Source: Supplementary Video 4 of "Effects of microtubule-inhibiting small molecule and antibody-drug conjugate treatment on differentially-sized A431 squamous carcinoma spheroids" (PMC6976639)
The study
The authors grow human A431 squamous carcinoma cells as spheroids in round-bottom ultra-low attachment plates and use automated live imaging to follow their size with or without auristatin drugs, given as a small molecule (MMAE) or as an EGFR-targeting antibody-drug conjugate (033-F). Auristatins inhibit microtubules.

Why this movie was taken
It belongs to a set following single spheroids through treatment, most likely seeded at 800 cells, grown for 9 days, then dosed at day 0. The drug is most likely 033-F, probably at an intermediate concentration, but drug and dose are not labelled in the frames. Single panel: grey is phase contrast; red is the nuclear fluorescent protein mKate2, stably expressed by the cells. Incucyte images, about one per hour for 14 days (printed clock day 0 to day 14). Scale bar 300 µm; field 1.52 x 1.17 mm.

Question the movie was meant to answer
How do the size, outline and red signal of a spheroid change, if at all, over two weeks with drug, and where?

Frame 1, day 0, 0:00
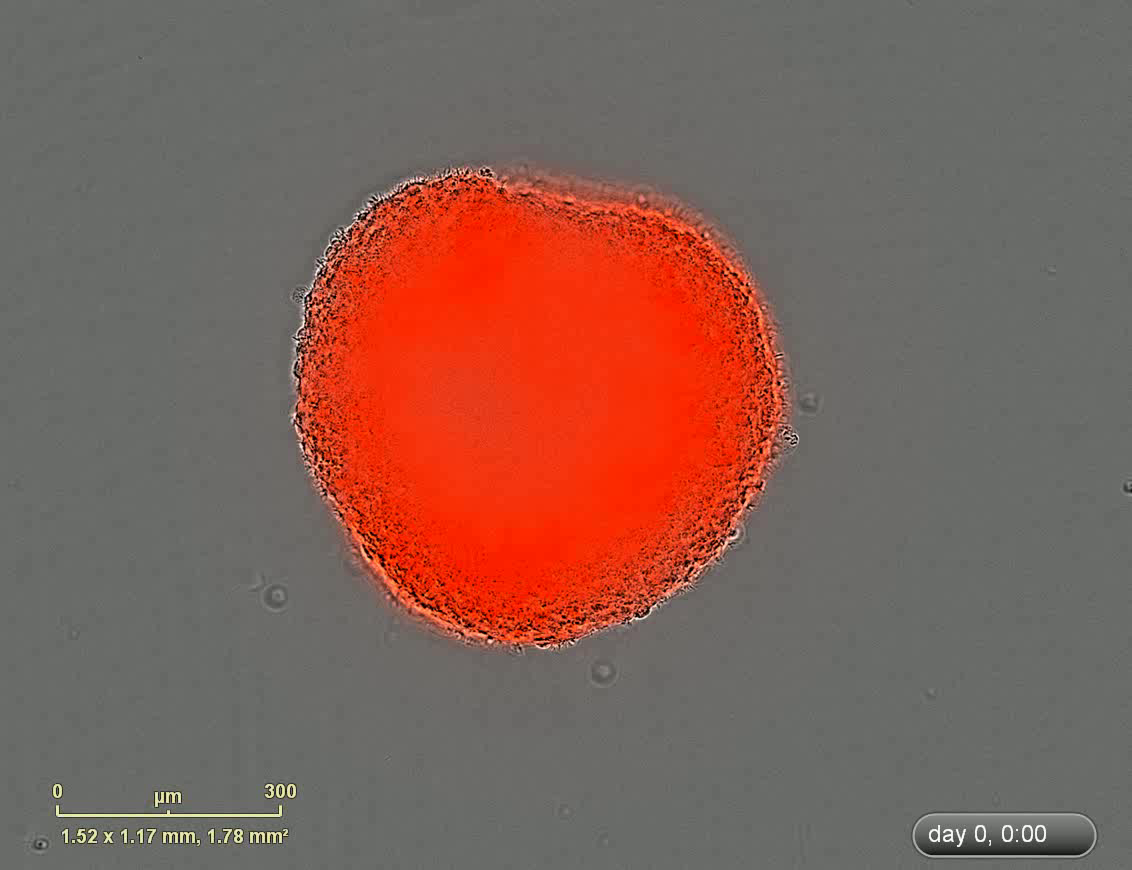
The A431 cells have built a compact, living tissue about 650 µm across, held together by cell-cell adhesion with no substrate to spread on. In spheroids this large, oxygen and nutrients typically fail to reach the middle, so proliferating cells concentrate in an outer shell around a quiescent, often necrotic core. Here the nuclear mKate2 signal fills the whole mass, as expected if the population is mostly intact and still holding the reporter. It looks slightly weaker just off centre, which could mean a stressed or dying core, but near-saturated widefield signal summed through the depth cannot settle that.

The surface cells form a tight, nearly round margin with a shallow indentation on one upper flank, probably a trace of uneven growth or packing. Few cells or fragments lie outside, so little shedding is evident at dosing.

The experiment likely tests an EGFR-targeted auristatin conjugate. A431 cells carry very high EGFR, so the antibody should bind the outer layers first, be internalised and release drug that blocks spindle microtubules. Cycling rim cells would then arrest in mitosis and die, while deeper cells could be spared by poor penetration or quiescence. At time zero no drug effect is expected; this is the baseline.

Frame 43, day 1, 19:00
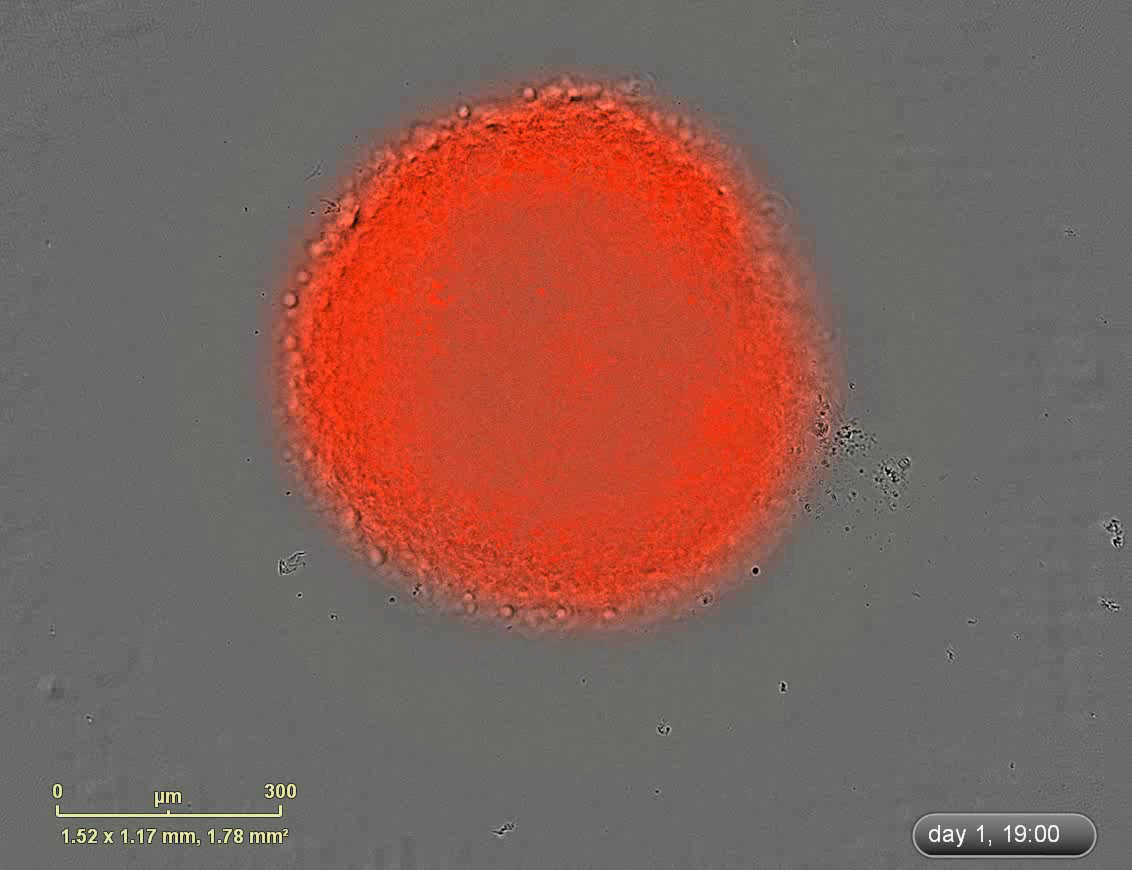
The spheroid is still enlarging, but its surface is changing in a way that fits an early antimitotic effect. Averaged over all directions, its labelled body widens from about 640 to 690 µm in the first 21 hours, to about 705 µm by day 1, 12:00, and then hardly at all. Rim cells may be finishing divisions before spindle block takes hold, though swelling or looser packing could add width.

Outer cells begin to stand out as rounded beads by 6 to 9 hours and ring the edge by 14 hours, as expected if internalised auristatin is holding them in mitosis; weakened adhesion or early death would look similar. The tissue also rolls about 60° in its non-adhesive well during the first 15 hours. The flank indentation turns with it and fills in to a flat stretch that can still be followed into day 1.

mKate2 weakens progressively in the interior while an outer shell stays strong, supporting the baseline hint of a compromised core. A companion spheroid that keeps growing with a smooth edge dims in the middle over the same hours, so necrosis or oxygen-limited reporter maturation is likelier there than direct drug action. Debris now lies beside one flank, but a focus shift toward the well floor exaggerates its sudden appearance and the blurred rim, so major shedding is unproven.

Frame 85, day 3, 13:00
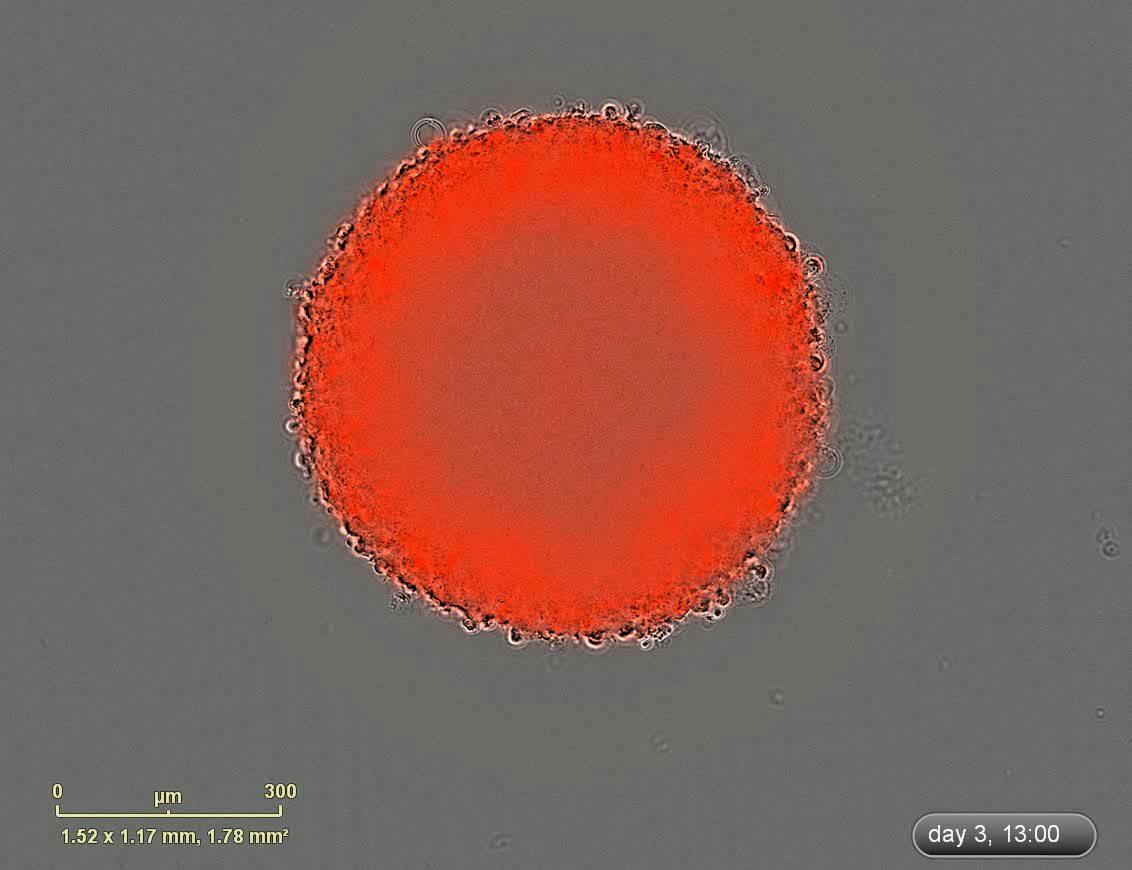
The spheroid has stopped growing. Its labelled body stays at 705-710 µm from day 1, 12:00 to day 3, 13:00, whereas a cycling A431 rim would be expected to keep enlarging it, as the companion spheroid with a smooth edge does over the same days. Cell gain therefore no longer exceeds loss.

Surface cells remain rounded into a continuous beaded fringe, and on day 2 some already balloon. Clear, thin-walled blisters appear from about 0:00 to 2:00 and reach about 50 µm by 12:00. This suggests mitotic arrest is passing into blebbing and death. The outermost layer also turns granular, with patchy mKate2, as though nuclei there are being lost. Most damaged cells seem to stay attached, since the flank debris grows only a little.

Inside, the mKate2-poor core becomes sharper, roughly 430 µm across beneath a shell about 140 µm thick. That depth matches typical oxygen-diffusion limits of 100-200 µm [PMC3899881], and the growing companion develops the same dim centre. Both favour hypoxia or necrosis over drug reaching the centre, although light attenuation in thick tissue may contribute.

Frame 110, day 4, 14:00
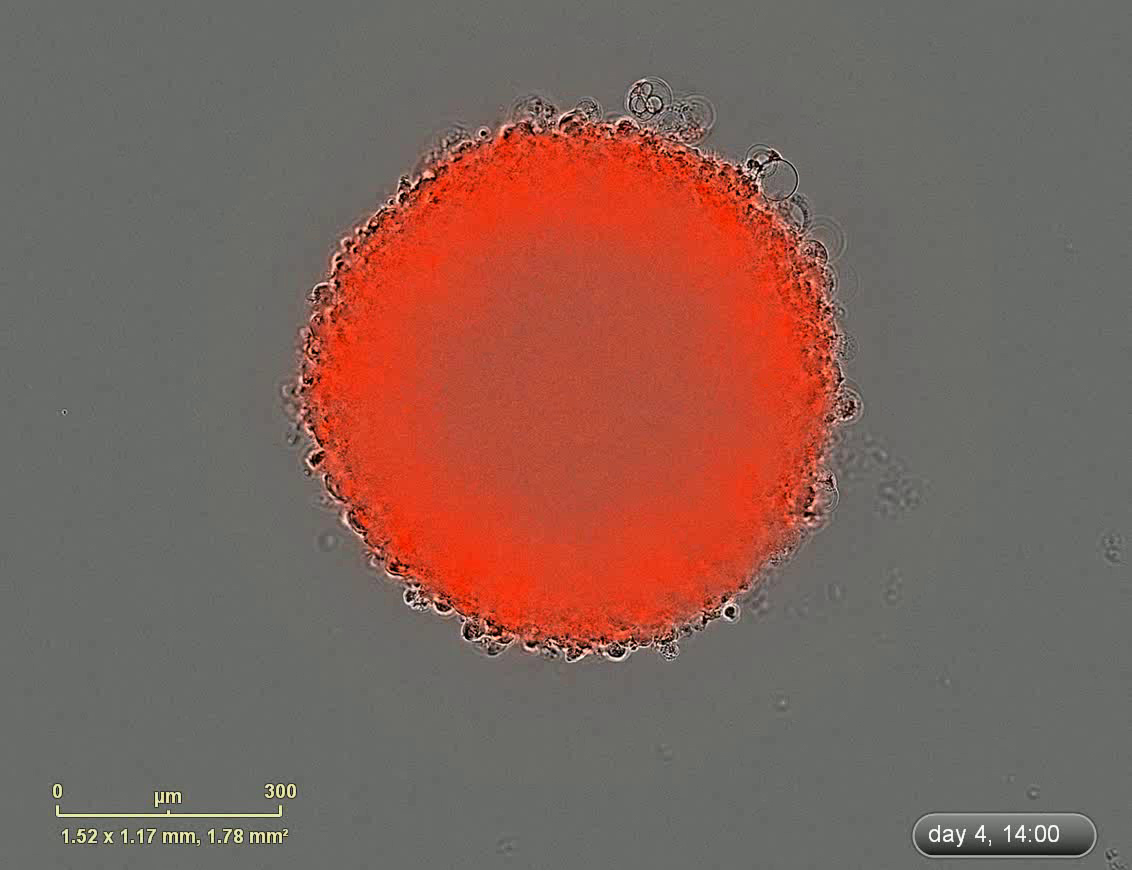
The spheroid is holding its size while its surface cells go on deteriorating. Its labelled body stays at about 703-707 µm, a plateau in which cell loss roughly matches any remaining division, or swelling at the edge masks loss.

Ballooning of rim cells becomes widespread. By day 4, 10:00 clear, thin-walled blisters crowd the upper flank, and by 14:00 some reach 50-60 µm, several times a normal A431 cell. They show little or no mKate2, which fits membrane swelling and nuclear loss during late death. One encloses several round bodies, perhaps apoptotic fragments, though a giant multinucleate cell formed by slipping out of mitotic arrest is also possible. Their shapes change within hours.

Beneath them, the shell keeps most of its mKate2, with individual bright nuclei resolved when focus drops lower, but the signal has dipped about 5% since day 3, 13:00. The dim core stays a little over 400 µm. Injury therefore still looks concentrated in the outermost layers, with most of the shell retaining its labelled nuclei.

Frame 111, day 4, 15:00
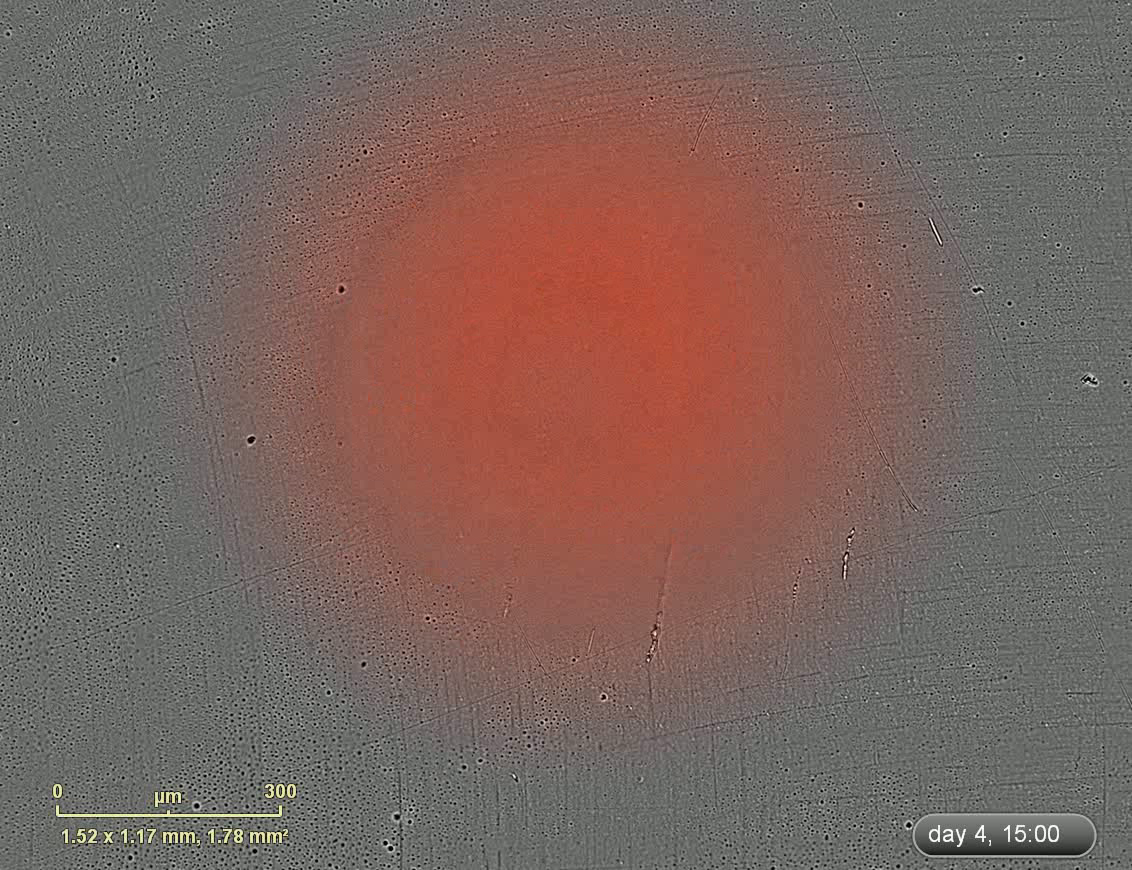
The spheroid almost certainly did not change in this hour. The microscope focused on the scratched plastic of the well instead of the tissue, so neither the beaded rim nor its ballooned cells can be assessed. The mKate2-positive cell mass is still in place, since its fluorescence persists as a diffuse glow centred roughly where the spheroid was.

The wider, fainter glow is not swelling or nuclear loss, and its brighter middle is not recovery of the core: defocus spreads light from the labelled shell outward and across the centre. Real dispersal of a 720 µm tissue, or renewed reporter expression in a probably hypoxic or necrotic core, would be very unlikely within an hour.

Surface-limited injury around a largely mKate2-positive shell therefore remains the working reading, to be tested when focus returns. The apparent depth and contrast of the core should be compared only between frames focused at similar levels.

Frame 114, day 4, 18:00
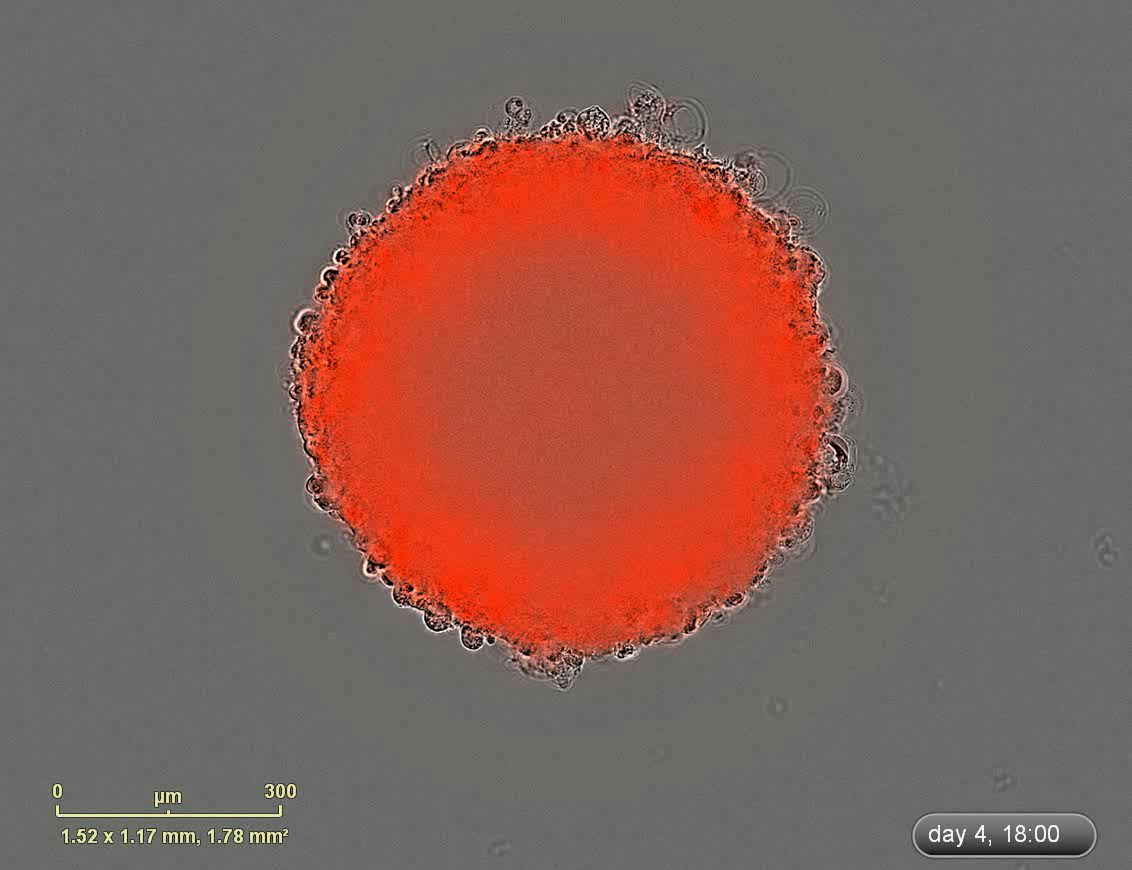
The spheroid came through the three-hour gap essentially unchanged: its injury is still confined to the surface, and the tissue beneath holds together. Once focus leaves the plastic after 17:00, its body measures about 700-715 µm across, within the scatter of the earlier plateau, and the mKate2-poor core is still close to 400 µm. This confirms that the broad glow and bright middle were defocus.

Rim cells remain rounded, and dark granular bodies now stud much of the edge, consistent with condensed, dying cells. Along the upper flank several blisters persist as faint, nearly empty rings about 50 µm wide with almost no mKate2. Such clear contents suggest water entry into cells whose membranes are failing, though some lie partly out of focus. They stay attached, and little new debris surrounds the tissue, so adhesion is probably retaining dying cells and keeping the diameter steady. Width alone may therefore understate the loss of viable cells.

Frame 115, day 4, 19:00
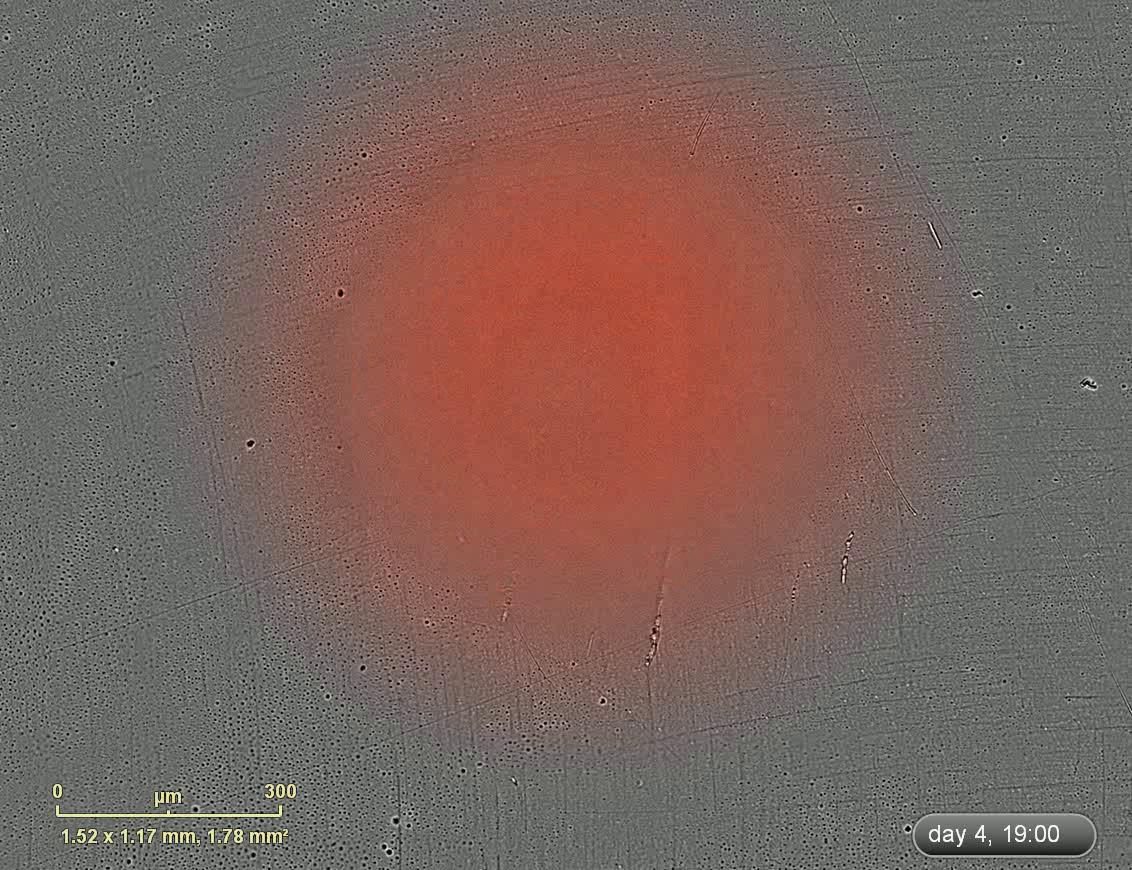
The spheroid probably did not change over this hour. Focus has fallen back onto the well plastic, as it did at 15:00, so the rim cells, their blisters and the true margin cannot be read. The labelled cell mass is still present, because mKate2 persists as a broad glow centred close to where the intact tissue sat an hour earlier.

The apparent loss of the bright shell and filling of the dim core again reflect defocused light from shell nuclei. After the 15:00 lapse, the same shell, core and beaded edge were back by 18:00, which makes a sudden collapse or core recovery now a poor explanation. Slow processes, such as continued death of rim cells and swelling of the blisters, may be under way, but this frame neither supports nor weakens them. The reading of surface-concentrated injury over a largely labelled shell stands untested until focus returns.

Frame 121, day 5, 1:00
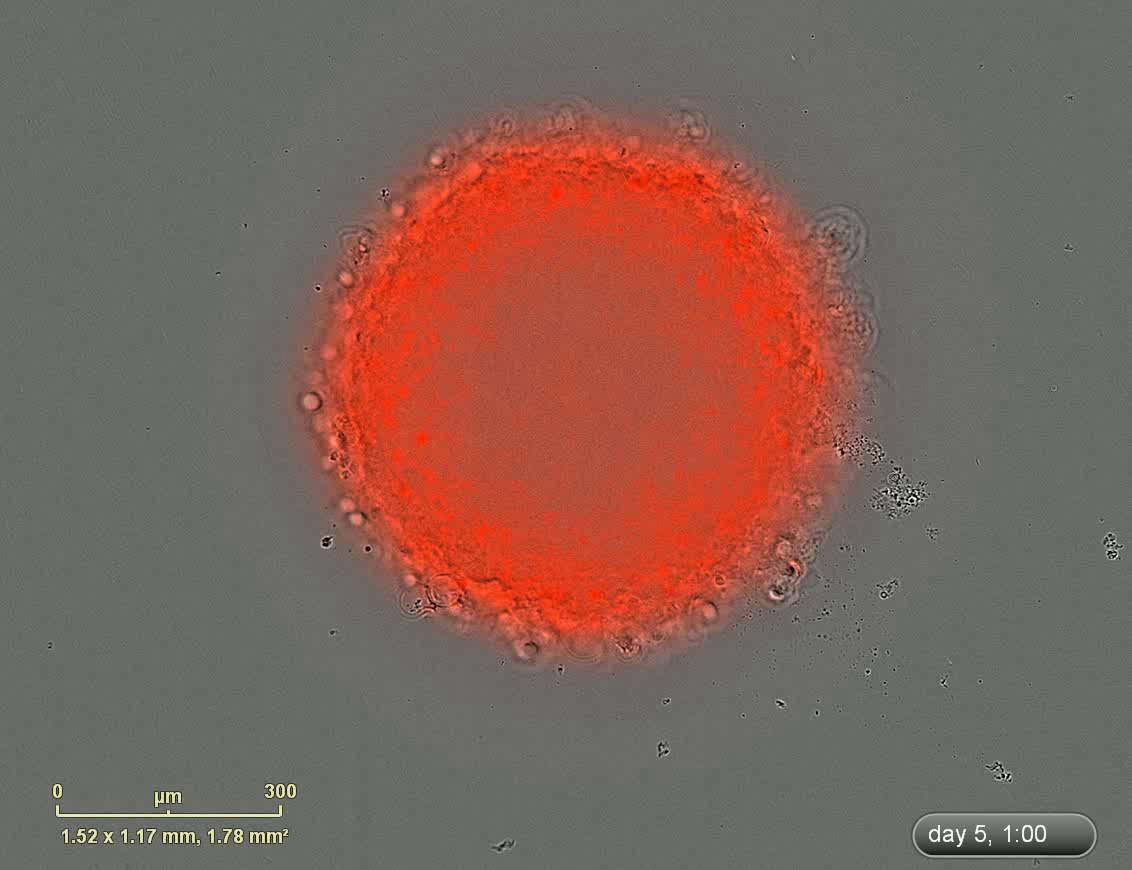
The spheroid is still in its plateau, with damage concentrated in the outermost cells while the tissue beneath stays cohesive. It is readable at day 4, 22:00 and 23:00 and at day 5, 1:00. In these frames the body is about 690-720 µm across, the mKate2-poor core stays near 400 µm and the labelled shell is continuous, so the glow at 19:00 was again defocus.

Rim cells keep changing. By 1:00 clear, nearly mKate2-free blisters, the largest about 70 µm wide, bulge from the flank above the debris, where a smaller cluster stood at 22:00. Such rapid remodelling fits cells losing volume control as they die, although slow rotation or a focal shift could also bring existing blisters into view.

Debris clumps beside that flank barely change, so most dying cells probably remain attached. Bright mKate2 spots in the shell show nuclei that still hold the reporter, but do not prove that they are dividing or undamaged.

